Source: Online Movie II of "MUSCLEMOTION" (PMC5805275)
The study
The authors build an ImageJ tool that measures movement in videos of heart cells and tissue from pixel intensity differences between frames, and compare its output with established methods for each type of preparation.

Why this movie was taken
It is an example of the simplest preparation, a single isolated cardiomyocyte derived from human pluripotent stem cells, used to compare the tool with optical flow analysis. The image is a single bright-field panel in grey levels; there is no fluorescent marker, and no drug or mutation is mentioned for this movie. The paper also films cells during patch-clamp recording; the dark object entering from the top edge is probably the patch pipette, but the text does not say so for this movie. The exact cell line, frame rate, total duration and scale are not given in the main text, and no clock or scale bar is visible in the frames.

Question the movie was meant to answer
Does a single isolated cardiomyocyte move over time, and if so, which parts move, in what direction and with what timing?

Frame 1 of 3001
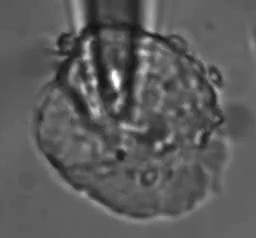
This is a single heart muscle cell made from human pluripotent stem cells, a type that is typically immature: rounded or polygonal rather than rod-shaped, with irregular ultrastructure and no regular T-tubule network [PMC5808345]. In such cells an action potential, spontaneous or triggered by injected current, opens L-type calcium channels; the entering calcium, amplified by release from the sarcoplasmic reticulum, binds troponin and lets myosin pull on actin. Sarcomeres shorten, drag organelles and membrane with them, and relax as SERCA and the sodium-calcium exchanger clear the calcium. If the spread edge is held firmly to the dish, shortening should mostly pull the contents inward; if the attachment yields, the outline should draw in as well. The movie asks which parts move, where to and when.

Here the cell has a thick, granular body beneath the probable patch pipette and a flatter, smoother sheet spread away from it, bounded by a broad, continuous margin. The granules are probably mitochondria, vesicles and other inclusions; they, with the dark spot and small ring in the thin region, can serve as natural markers of strain. The bright flanks that continue the pipette's edges into the body are probably at least partly its optics rather than cell structure. Small blebs stud the edge of the thick side, perhaps a sign of mild membrane stress. No striations are resolved, so myofibril direction is unknown, and one frame cannot tell whether the cell is resting or contracted.

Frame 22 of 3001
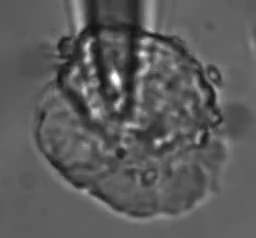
The cell starts to contract in this interval, so the first frame showed it relaxed. It stays still through about frame 13; by frame 19 it has made more than half of its shortening, and the movement has grown further by frame 22. A quiet period followed by movement across almost the whole cell fits an action potential whose calcium rise recruits myofibrils nearly together. Whether the cell fired by itself or was paced through the probable pipette cannot be told.

The whole cell gathers inward, including its outline. The shoulder beside the pipette and the margin of the thin sheet on the opposite side of the cell are drawn toward each other, while the bright bar below the pipette tip shortens and shifts and the dark spot moves toward the body. Granules in the thick body slide toward its free edge, which itself draws in only slightly, so that region is squeezed and its rim becomes broader and darker. The ring moves least. The edge of the thin sheet therefore does not act as a fixed anchor: its adhesions are probably sparse or compliant, or the lamella is pulled in as a sheet. The pipette stays put, so stage drift is unlikely.

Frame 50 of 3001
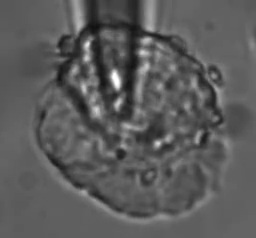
The cell passes the peak of its contraction and relaxes. Shortening creeps to its maximum at about frames 31 to 37, still holds in most of the cell at 43, and has fallen by roughly half at frame 50: the bright bar below the pipette tip lengthens again, the granules beside the pipette spread out, the dark spot slips back away from the body, and the thick side's broad rim thins. Letting go takes longer than the onset did.

At the peak the margin of the thin sheet has been pulled inward by about 1.5% of the cell's diameter and the shoulder beside the pipette by about 2%, bringing the two about 4% closer together; both are moving back out by frame 50. A dark crease also sharpens at the peak, running from a notch in the margin toward the dark spot, so the thin sheet is probably buckling under the compression.

Underneath, cytosolic calcium is probably falling as SERCA and the sodium-calcium exchanger remove it, so thin filaments switch off and cross-bridges detach. The contents and margin then return by elastic recoil, probably of titin, the cytoskeleton and compliant adhesions. Reversal along the same path argues against creeping or pipette damage; whether relaxation is complete is not yet clear.

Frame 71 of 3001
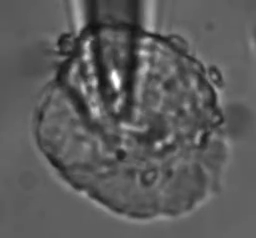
The cell finishes most of its relaxation, with only a slow tail of lengthening left. Much of the remaining change comes by about frame 61: the dark spot slips farther from the body, the bright bar below the pipette tip straightens and lengthens, and both the thin sheet's margin and the shoulder beside the pipette ease back outward. By frame 71 about a tenth or less of the shortening remains in most parts of the cell.

Fast release followed by a slow tail is typical of cardiac relaxation. Here, the last cross-bridges are probably detaching as calcium nears its resting level, while viscous cytoplasm slows the elastic recoil. In stem-cell-derived cardiomyocytes the calcium signal itself declines more slowly than in adult cells [PMC5808345], which would prolong this phase, but motion alone cannot separate slow calcium removal from slow mechanics. The near-complete return of the margin suggests that its adhesions stretched or slid reversibly, and that this beat left little lasting deformation; no second beat begins yet.

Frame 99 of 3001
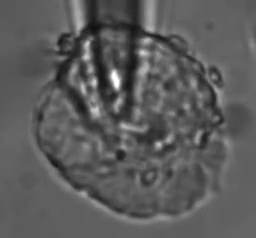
The cell enters diastole, its resting phase between beats. From frame 71 to about frame 91 the last few percent of the shortening fade away, seen as a very small further return of the bar below the pipette tip, the dark spot and the margin; after that everything holds still to frame 99. The margin comes back to its starting place within a small fraction of the distance it was pulled, which suggests a stable resting shape and a reversible attachment.

Cytosolic calcium is probably low, with tropomyosin blocking most myosin sites on actin and the sarcoplasmic reticulum holding calcium for the next release. Stillness does not mean electrical silence. Many stem-cell-derived cardiomyocytes have almost no inward-rectifier potassium current [PMC4315032], so their membrane can drift toward threshold during diastole without any movement. This cell may be doing that, or waiting for a stimulus through the probable pipette; bright-field images cannot tell, but the regularity of later beats may offer a clue.

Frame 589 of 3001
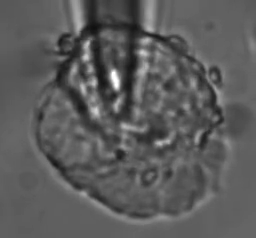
The cell keeps beating steadily: five more beats pass in this interval, one every 100 frames, and the one around this frame closely repeats the first. It is at rest through about frame 503, begins to shift by 515, is strongly shortened at 528 and 540, is mostly released by 552, and is nearly back at rest by 577. The same regions take part: the bright bar below the pipette shortens, granules crowd toward the thick edge, the crease sharpens across the thin sheet, and the sheet's margin is again pulled inward and returns.

The intervals between these beats vary by no more than about a frame, which leans toward pacing through the probable pipette, though a very stable spontaneous pacemaker could produce it. Calcium release and recovery are probably well matched from beat to beat, with no sign of run-down or contracture.

The resting interior has changed slightly: two bright granules at the body's lower edge now form one curved streak. Organelles have probably been rearranged slowly, since the sharp neighbouring structures argue against a focus shift.

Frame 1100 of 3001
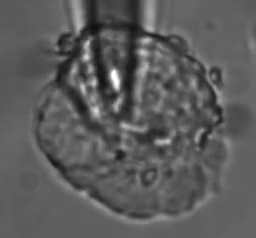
The cell is still beating with nearly the same strength and timing, so excitation, calcium cycling and the myofilaments show no clear run-down. In the latest beat it rests at frame 1002, starts to shift by 1014, is strongly shortened at 1027 and 1039, mostly released by 1051, and nearly back at rest by about 1075. The bar below the pipette tip shortens and recovers as before, and the margin of the thin sheet is pulled in and returns. The bright strip along the pipette kinks and straightens too; it continues the pipette's own edge, so it probably shows the cell deforming against that edge rather than a loaded structure of its own.

Five more beats arrive, again one every 100 frames without a skip. In spontaneously beating clusters of such cells, beat intervals vary by about 3% on average [PMC6773847]; here they vary by less than 1%. That favours pacing through the probable pipette, but a stable spontaneous pacemaker remains possible.

The resting outline is unchanged, but the curved streak at the body's lower edge is now a short straight bar. It is probably a refractile inclusion turning or shifting slowly in depth, so the earlier change need not have been two granules joining.

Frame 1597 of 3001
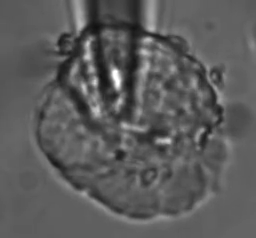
The cell still completes its contraction cycle with little change in vigour, so excitation and calcium handling appear stable. In the latest beat it is at rest through frame 1511, strongly shortened by 1523 and 1536, largely released by 1548, and close to rest by 1573. The bar below the pipette tip shortens and the margin of the thin sheet is pulled inward, then both recover, so sarcomere shortening still loads the same compliant edge along much the same path. The beats keep their 100-frame spacing throughout the interval.

The pipette has begun to slide slowly sideways. By the end of the interval it has moved by about half a percent of the cell's width. The granules and thick edge beside it shift the same way by a smaller amount, while the margin of the thin sheet does not, so the stage is not drifting and the pipette tip probably drags on the body.

The resting interior also changes slowly: the dark granule beside the ring looks more like a small ring itself, probably an inclusion turning or moving in depth. A faint streak between the dark spot and the ring is too close to compression blocks to read as a structure. The bleb outside the thick edge has become irregular as a small lump grows on its outer side. There is no sign of contracture.

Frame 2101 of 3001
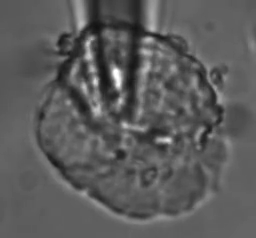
The cell keeps contracting with much the same vigour and time course, so after 21 beats its excitation, calcium cycling and myofilaments show no clear fatigue. In the latest beat it rests at frame 2003, is already shortening by 2015, stays strongly shortened at 2027 and 2040, is mostly released by 2052 and settles by about 2077 to 2089. The bar below the pipette tip shortens and the thin sheet's margin is pulled in as far as before, then both recover. Shortening still rises faster than it decays, as expected if calcium release is abrupt and its removal, plus viscous recoil, is slower.

Every beat in the interval keeps the 100-frame spacing, which fits pacing better than a spontaneous rhythm without proving it.

The pipette has continued sideways and now sits about 1% of the cell's width from its earlier position. The thick body beside it has followed part of the way and the far margin of the thin sheet has not, which supports a mechanical link between tip and body. The irregular bleb outside the thick edge now carries a distinct round lobe; the bleb still moves in and out with each beat, so it remains tethered to the cell.

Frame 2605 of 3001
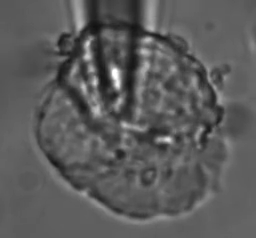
The cell still beats with the same time course, so calcium release, calcium removal and the myofilaments show no general run-down after 26 beats. In the latest beat it rests at frame 2507, is strongly shortened by 2519 and 2531, is partly released by 2544, and returns through a slow tail to rest by about 2581. The two edges of the cell are pulled in nearly as far as in the first beats, but the bar and the inclusion below the pipette tip now travel about 10 to 20% less. Local stiffening or slow rearrangement around the tip fits this better than a weaker beat. If the probable pipette had opened into the cytoplasm, washout of soluble regulators could have weakened the whole cell; that is not seen.

Near peak shortening, a crease across the thin sheet sharpens to about twice its resting contrast, then fades as the cell relaxes. The sheet is probably buckling as its margin and the moving body are drawn together, so it transmits strain while perhaps contributing little shortening itself.

The pipette slides most of the way back, and the thick body beside it returns with it. The bleb outside the thick edge is clearly lobed but still moves with each beat.

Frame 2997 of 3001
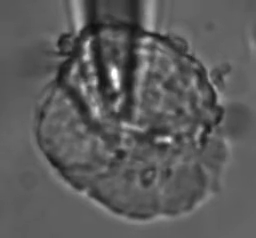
The cell completes its thirtieth beat and ends the movie at rest, so excitation, calcium handling and cross-bridge cycling work to the end. The body rests through frame 2911, is strongly shortened at 2923 and 2936, releases through 2948 and 2960, and is nearly settled by 2973. The bar below the pipette tip shortens, the thin sheet's margin and the shoulder beside the pipette are pulled toward each other, and all recover, so the whole cell is compressed and returns elastically rather than pulling only its contents against a fixed rim.

All 30 beats come one every 100 frames, with less than 1% variation, none missed or added. That is steadier than the average of about 3% in spontaneously beating clusters [PMC6773847], and cells of this type can be driven through a patch pipette at a fixed rate [PMC4315032]. Pacing is therefore the likelier explanation, but nothing in the image reports the stimulus.

The crease in the thin sheet again doubles in contrast at the peak, leaving a fainter line at rest, so beat-linked buckling is well supported. Travel of the bar and inclusion below the pipette tip remains smaller than at the start, while the shoulder and the far bottom margin move as far as ever. The pipette is back near its starting place. Small changes around the dark spot and ring probably reflect shifting inclusions.

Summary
The stem-cell-derived heart muscle cell contracts as a whole and pulls its compliant edge in with it. Calcium release probably lets myosin pull on myofibrils in the thick body, and the cell returns by elastic recoil as calcium is cleared. It rested until about frame 13, was most shortened at about frames 31 to 37, had let go by half at about 50, and lost the last few percent by about 91. It made 30 beats, one every 100 frames with less than 1% variation, none missed or added, each more than half shortened for about 32 frames. The cell ended the movie at rest with its outline nearly unchanged. Strength stayed nearly constant at the cell's edges (within about 10%), but the bar and inclusion below the pipette tip travelled about 20 to 25% less by the end.

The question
Yes, the cell moves, and the movie answers this clearly. The largest and most reliable movements are inward: the shoulder beside the pipette by about 2% of the cell's diameter, the thin sheet's margin opposite it and the bar below the pipette by about 1.5%. The shoulder and margin come about 4% closer at each peak. The dark spot moves a little less and the ring least. Granules in the thick body slide toward its free edge, which draws in only slightly, so that region is squeezed. The outer margin is thus not a fixed anchor. Timing is clear in frames: onset in about 12, release in about 25 to 30. Time in seconds and beat origin are not answered; the regularity favours pacing, since spontaneous clusters vary by about 3% on average [PMC6773847], but does not prove it.

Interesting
At every peak a crease from a notch in the margin toward the dark spot doubles in contrast and then fades (frames 37, 2533, 2935). The thin sheet probably buckles because it contracts little itself. This is well supported; where the myofibrils lie is a guess. Labelled sarcomeres and adhesions would test it.

The inclusion at the body's lower edge creeps toward the body during diastole, by about 2% of the cell's diameter, until about frame 2300, while changing from two granules to a bar; a knob on the thick edge also shifts. Beating may ratchet organelles, or local resting tension may rise. The shift is certain, the cause is not. Track mitochondria and resting calcium with and without a myosin inhibitor.

The pipette slides sideways by about 1% of the cell's width up to about frame 2100 and is back by 2997. The body beside it follows about a third of the way and the lower margin does not, so the tip is probably coupled to the cell and could constrain contraction. The reduced travel near the tip may be linked, but it does not recover when the pipette returns. Compare strain before and after attaching the pipette, and move it deliberately.

A round bleb outside the thick edge grows a second lobe from about frame 1500 and is clearly lobed by 2101. It still moves with every beat, so it is tethered rather than shed; membrane stress is possible. Membrane dye and annexin V would help.

